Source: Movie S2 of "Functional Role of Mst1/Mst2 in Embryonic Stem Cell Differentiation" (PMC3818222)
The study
The authors derived mouse embryonic stem (ES) cells lacking both Hippo-pathway kinases, Mst1 and Mst2 (Mst-/-), from blastocysts of mutant mice. They compare them with wild type ES cells in self-renewal, proliferation and differentiation, including differentiation towards the cardiac lineage.

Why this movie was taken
It is the Mst-/- half of a pair; Movie S1 shows wild type embryoid bodies (EBs) in the same medium. EBs were grown from single ES cells without 2i and LIF, and at day 6 were plated on human fibronectin-treated dishes to induce cardiac lineage cells. The text cites the movies with observations on day 3 of this culture, but the caption gives no age for this sample. Single panel, transmitted light (the matching still figure is phase contrast); no fluorescent marker is described, so colours report nothing. No clock or scale bar is visible in the supplied frames; frame interval and pixel size are not stated.

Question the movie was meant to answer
Is there any spontaneous beating in plated Mst-/- EBs under cardiac differentiation conditions, and if so, where?

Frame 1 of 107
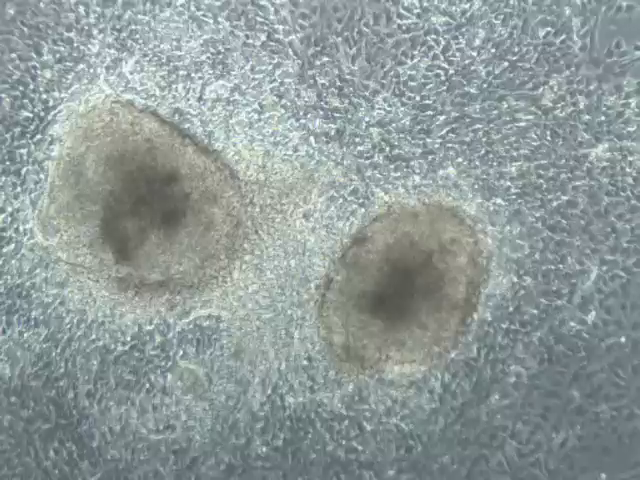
Two Mst-/- embryoid bodies have attached to fibronectin and sent out a broad skirt of cells. Each keeps a thick, rounded core, so many cells deep that its centre transmits little light, while the surrounding outgrowth has thinned to a nearly continuous sheet of flattened, polygonal to spindle-shaped cells. The sheet is densest between the two bodies, where their outgrowths have probably merged. Adhesion and outgrowth therefore proceed without Mst1 and Mst2, the kinases that normally act through Lats to restrain the growth-promoting co-activator YAP (PMC3849747); how much of the outgrowth comes from migration and how much from division, one frame cannot say.

In other ES cell cultures, withdrawal of LIF and 2i lets the cells leave pluripotency, and some pass through mesoderm to become cardiomyocytes. Pacemaker-like cells then depolarise spontaneously, calcium entry and release drive actomyosin sarcomeres, and gap junctions spread the excitation, so a patch shortens together and tugs its neighbours, typically about once a second or so. Such patches often lie in or beside the core.

The test is whether these mutant cells have built that machinery: a beat should appear as repeated, local, reversible displacement, unlike slow crawling or a shift of the whole field. A single frame cannot show contraction, and phase contrast cannot identify cardiomyocytes by shape, so for now the tissue is attached and spread, with its cardiac fate unknown.

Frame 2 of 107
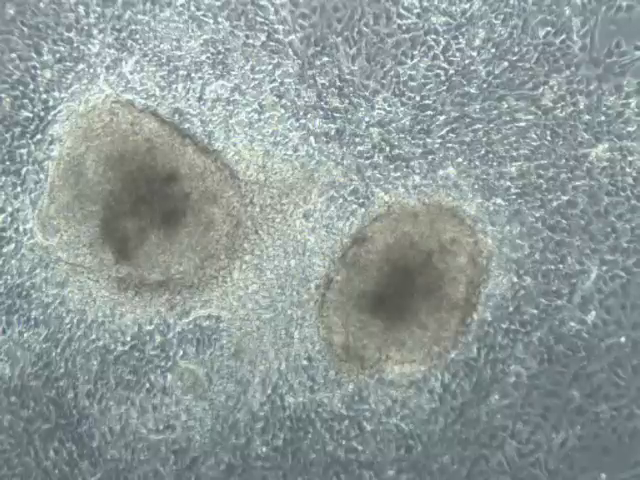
Neither embryoid body shows a detectable contraction across this single interval. The rims of both cores, the dense cell bridge between them and the surrounding sheet hold the same positions, and fine texture is redrawn across the whole field without any boundary moving.

This says little about cardiac fate. A beating patch spends much of each cycle relaxed, while its pacemaker-like cells drift slowly back toward threshold, and neighbouring frames could both fall in that pause. The pair may even show almost the same instant: in the companion wild type movie, tissue positions change only about every five or six frames, and this recording was probably made the same way. Quiet tissue here therefore fits either resting cardiomyocytes between beats or cells that have not built a contractile apparatus. The stationary core margins now serve as a reference against which any later local, reversible pull can be judged.

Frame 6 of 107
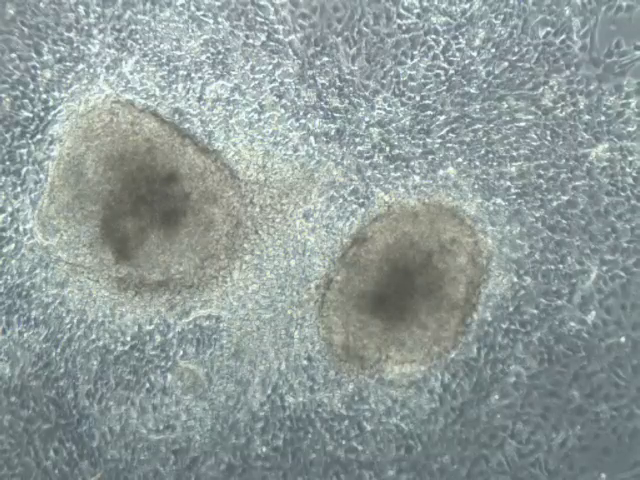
The two Mst-/- embryoid bodies stay mechanically quiet through this run of consecutive frames. Both core margins, the dense bridge between them and the curved fold in the sheet below the larger body keep their positions, with no pull followed by recoil. The crisper cell texture at the end spans the whole field at once, so it reflects a refresh of the video compression rather than cells shortening or rounding.

The fold is a useful strain gauge, because a contracting patch in the nearby core or sheet would probably tug it through cell-cell junctions. Its stillness argues against a strong, synchronous contraction there during these frames. It does not exclude a few weakly contracting cells buried in the thick core, or a pause between beats, since the time covered is unknown. The cells' steady adhesion and cortical tension, which hold the sheet in place, are enough to explain what is seen so far.

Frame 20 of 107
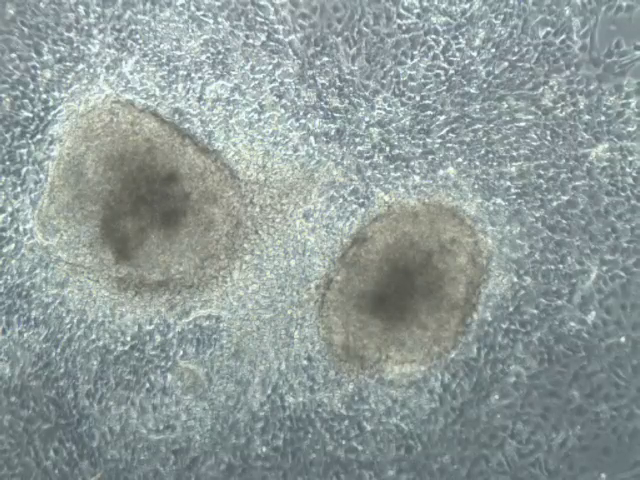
Both Mst-/- embryoid bodies remain mechanically quiet, now through about the first fifth of the movie. The core margins, the bridge between them and the fold below the larger body show no pull and recoil. The flattened cells of the sparse outgrowth beside the smaller body also keep their outlines and neighbours, with differences no larger than video flicker.

That second stillness helps with the unknown timescale. Spreading cells in culture typically crawl and reshape their protrusions over minutes to hours, so the lack of any rearrangement suggests this stretch is short, probably seconds or less.

The companion wild type movie gives a better ruler. There, tissue beside a dense core contracts and recoils about every 28 frames. If both movies run at the same rate, the mutant tissue has been watched for less than one wild type cycle, so this quiet could still be a single resting phase. Quiescence also cannot show whether cardiac cells are absent or present but not yet contracting.

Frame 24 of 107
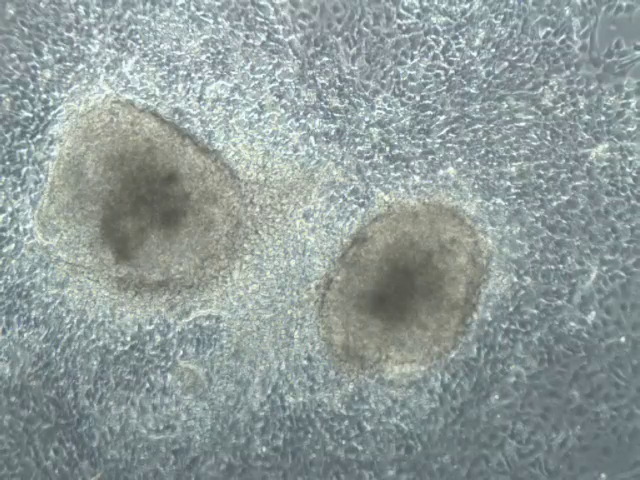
Neither Mst-/- embryoid body contracts visibly over these few frames. The sheet below the larger body keeps its fold, the small rounded mound beneath it and the lower core margin in the same relation to one another, and cell texture is almost unchanged.

The mound adds a second landmark. A coupled patch pulling from the core would probably change the gap between the core margin, the fold and the mound, then let it recover, and that gap stays constant. The interval is too brief to add much to the case against beating. It is consistent with a sheet held by steady adhesion and cortical tension, and still leaves room for a resting phase or for weak contraction buried in the cores.

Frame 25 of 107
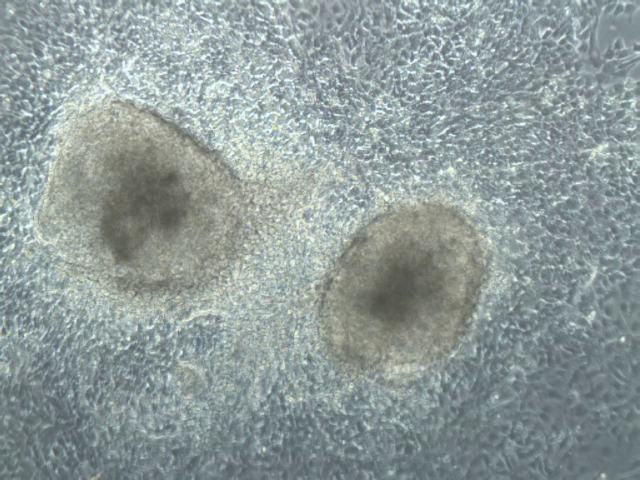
The Mst-/- tissue shows no contraction across this single interval. The upper rim of the smaller embryoid body, and the elongated, roughly aligned cells in the sheet beyond it, keep their outlines and spacing. The larger body's margin is equally still. Fine grain changes everywhere at once without displacing a boundary, a video refresh that should not be counted as a twitch.

The aligned cells extend the test to the side of the smaller body away from the fold and mound. A coupled patch shortening in that rim would probably draw the nearest cells toward it more than distant ones, and no such gradient appears. Their alignment probably reflects crowding and traction during outgrowth, and does not by itself indicate muscle. One interval can still fall within a resting phase, so cardiac fate stays open.

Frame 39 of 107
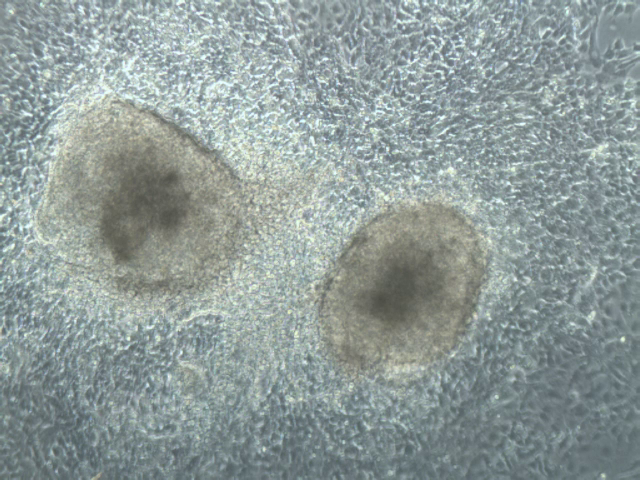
The two Mst-/- embryoid bodies still show no contraction, now more than a third of the way through the movie. The smaller body's rim, the aligned cells beyond it and the bright cell clusters farther out in the sheet keep their spacing throughout. Sharpness and contrast vary slightly, but no boundary is pulled and released.

The quiet has now outlasted one beat cycle of the companion wild type movie, about 28 frames, if the two run at the same rate. A vigorous, coupled patch beating at that pace therefore looks less likely. Slower rhythms or weak contraction deep in a core remain possible.

If beating is truly absent, one candidate cause is excess YAP activity. In other work on Mst1/Mst2-knockout mouse ES cells, raised nuclear YAP favoured neuroectoderm genes, and embryoid bodies expressed less of the mesendoderm, mesoderm and heart-development programme (PMC7367178). YAP's role in self-renewal itself is disputed (PMC7948423). Nothing here reports YAP, and immature, not yet excitable cardiomyocytes would look just as still.

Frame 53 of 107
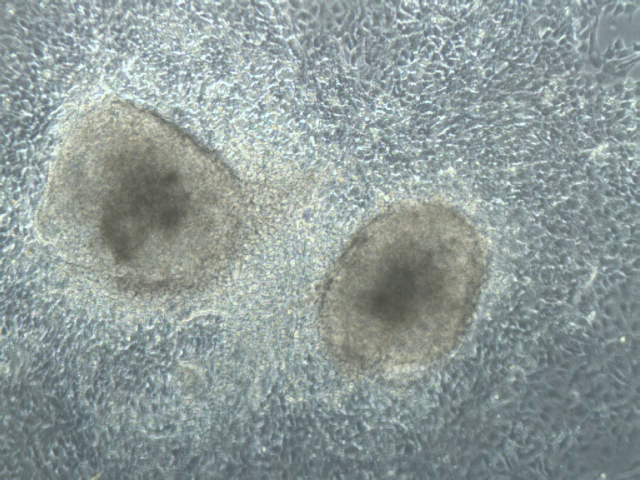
Both Mst-/- embryoid bodies remain mechanically quiet as the movie reaches its midpoint. The smaller body's upper rim holds its distance from the bright clusters in the surrounding sheet, and the aligned cells between them neither bunch toward the rim nor spring back. Small changes in sharpness have no consistent direction.

The larger body's interior also stays fixed: the dense lobes in its core, where tissue is probably thickest, keep their shape and spacing. A sizeable contracting patch inside would probably shift these lobes through cell-cell adhesions. Still lobes alone are weak evidence, though. In the companion wild type movie the dense core barely moves while the thinner tissue beside it beats. The stronger point is that the mutant's thinner rims and sheet, the kind of tissue that beats in wild type, are still too. A few weakly contracting cells could be missed.

Nothing here distinguishes failed cardiac commitment from cardiomyocytes that are immature or not yet spontaneously active, and the unknown culture age keeps both open.

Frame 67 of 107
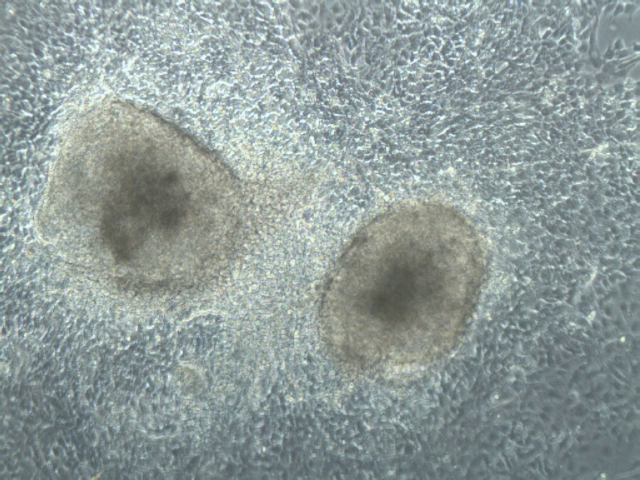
Neither Mst-/- embryoid body contracts visibly over this interval, and the tissue has now been quiet for more than 60% of the movie. The smaller body's rim, the streak-like bright cells in the sheet beyond it and the aligned cells between them keep their spacing, as do the dense core lobes of the larger body. Texture varies slightly without direction, as before.

Duration matters here. In the companion wild type movie a contraction stays visible for about 5 to 11 frames and returns about every 28. If the mutant movie runs at the same rate, this interval covers half of such a cycle and the quiet so far more than two, so strong beating at the wild type pace is unlikely to have slipped through. A slower rhythm is still possible.

The steady positions fit a sheet whose adhesions balance resting cortical tension, with no detectable added pull from sarcomeres. Whether cardiac cells are absent, immature or too weak to move their neighbours remains unresolved.

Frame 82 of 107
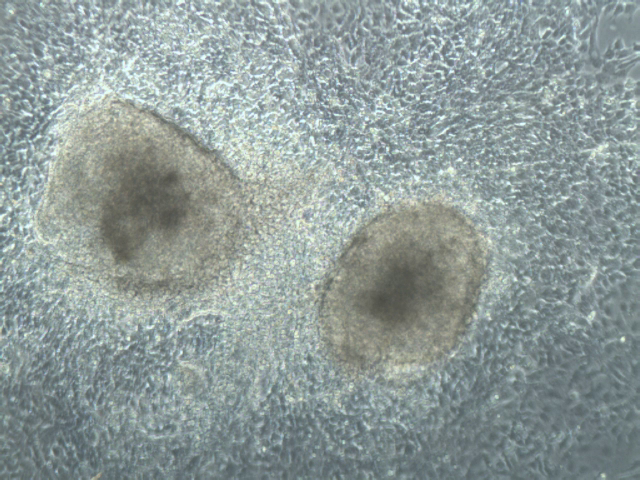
Neither Mst-/- embryoid body contracts visibly over this interval, which takes the quiet period past three-quarters of the movie. The smaller body's rim keeps its curvature and its spacing from the aligned cells beyond it, and the larger body's core lobes and the fold below it also stay put. Slight variations in texture displace no boundary.

The bridge between the bodies adds a further point. If it contained coupled cardiomyocytes, excitation starting in one body could probably cross it and pull on both, but the gap between the two margins stays constant. No such shared rhythm is evident, although the bridge may simply be non-muscle outgrowth, which would leave each body mechanically independent.

The evidence increasingly favours tissue without strong spontaneous beating during this recording. That is a functional result only: cardiac genes could be on without mature sarcomeres or pacemaker activity, and phase contrast would not reveal it.

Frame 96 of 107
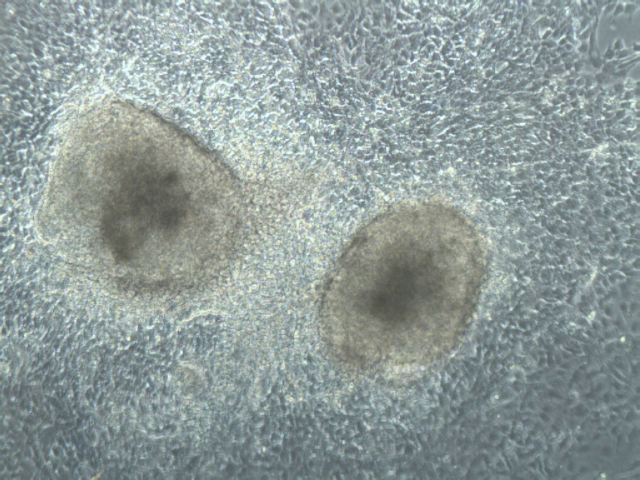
Neither Mst-/- embryoid body contracts visibly over this interval, so the tissue has now been quiet for about nine-tenths of the movie. The smaller body's upper rim and the aligned cells beyond it keep their spacing, and the larger body's core lobes, the bridge and the fold hold still, with only directionless flicker in texture.

The companion wild type movie shows what is missing. There, thinner tissue beside a dense core contracts and recoils repeatedly, and drags a small attached cell aggregate about 2% of its own width at most strokes. The mutant landmarks hold still to better than a twentieth of that stroke, for more than three wild type cycles if the frame rates match.

What the difference means still depends on age. In one other mouse culture, beating cells first appeared in wild type embryoid bodies on day 8 (PMC10729424). If this sample is at day 3 after plating, or about day 9 overall, quiet tissue would fit delayed or impaired cardiac differentiation. If it is younger than the wild type sample, age alone could explain the contrast. Two mutant bodies cannot decide between these.

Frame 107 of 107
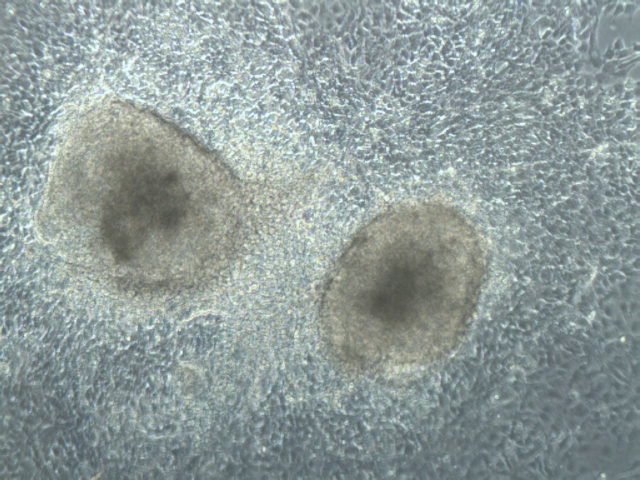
The Mst-/- embryoid bodies end the recording as quiet as they began, with no visible contraction in either core, the bridge or the surrounding sheet. The smaller body's rim and the aligned cells beyond it keep their spacing to the last frame, and only directionless texture flicker remains.

The answer to the movie's question is therefore no detectable spontaneous beating, and so no beating site, whereas the companion wild type movie shows repeated contraction beside its dense core. The mutant cells can adhere to fibronectin, spread and hold a coherent sheet, which needs integrins, junctions and non-muscle actomyosin, but they show no rhythmic, coordinated sarcomeric shortening.

The missing step could lie in cardiac commitment, sarcomere assembly, pacemaker activity or calcium coupling, and stillness cannot separate these. Staining for cardiac troponin would probably show whether cardiomyocytes are present, and calcium imaging whether they are excitable. The pair of movies points toward a defect in the mutant, but counts of many bodies of matched age are needed before blaming loss of Mst1 and Mst2.

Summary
Two Mst-/- embryoid bodies have attached to fibronectin and spread a nearly continuous sheet of cells around thick cores. Adhesion and outgrowth therefore do not require Mst1 or Mst2. In other ES cell cultures, some cells leaving pluripotency become cardiomyocytes: pacemaker-like cells depolarise, calcium triggers sarcomere shortening, and gap junctions synchronise patches that tug their neighbours.

No such pull and recoil is visible here. From frame 1 through frames 20, 39, 67 and 107, the core margins, the bridge between the bodies, the fold below the larger body and the aligned cells beyond the smaller one keep their relative positions. Texture changes are compression effects. No clock or frame interval is given, so these times are frame numbers only. The lack of cell crawling suggests a short recording, probably seconds. Adhesion balanced by resting cortical tension is enough to explain the stillness; the cells' cardiac identity remains unknown.

The companion wild type movie is different. Thinner tissue beside its dense core contracts and recoils about every 28 frames, four times in all, and pulls on a small attached aggregate. At that pace the mutant recording would hold three to four beats.

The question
I saw no spontaneous beating, so there is no beating site to locate. The movie argues fairly clearly against strong, coordinated contraction in these two bodies during this recording: across all 107 frames the landmarks hold still to better than a twentieth of the usual wild type stroke. A rhythm much slower than the wild type one, or weak contraction deep in a core, could be missed; even in wild type the dense core barely moves while its neighbour beats. The two movies may not share a frame rate or culture age, since neither is stated. Two bodies cannot establish how often mutant bodies beat, or that losing Mst1/Mst2 is the cause. Other work on Mst1/Mst2-knockout ES cells makes impaired cardiac commitment plausible, because raised nuclear YAP disturbed their mesendoderm programme and lowered heart-development genes (PMC7367178). Age-matched counts of many bodies are needed.

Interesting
1. The larger body has an irregular, lobed dense core, while the smaller has one compact centre. The lobes could be extra thickness, fused aggregates or dying, poorly oxygenated tissue. The difference is clear, its cause uncertain. Optical sections stained for nuclei, cleaved caspase-3 and a hypoxia probe would separate these.

2. The outgrowth is uneven: cells are crowded between the bodies and flatter and sparser far beyond the smaller one. Merged outgrowths probably explain the crowding, but local proliferation could contribute. EdU labelling and long time-lapse would test this. YAP staining across the gradient, compared with wild type, would show whether density still regulates YAP without Mst1/Mst2; I am unsure that it does.

3. Cells beyond the smaller body's upper rim are elongated and roughly aligned. This could reflect migration, crowding or a mesenchymal fate. I am fairly sure of the alignment, but not of its meaning. Traction-force microscopy and staining for E-cadherin, vimentin and cardiac troponin T would help.

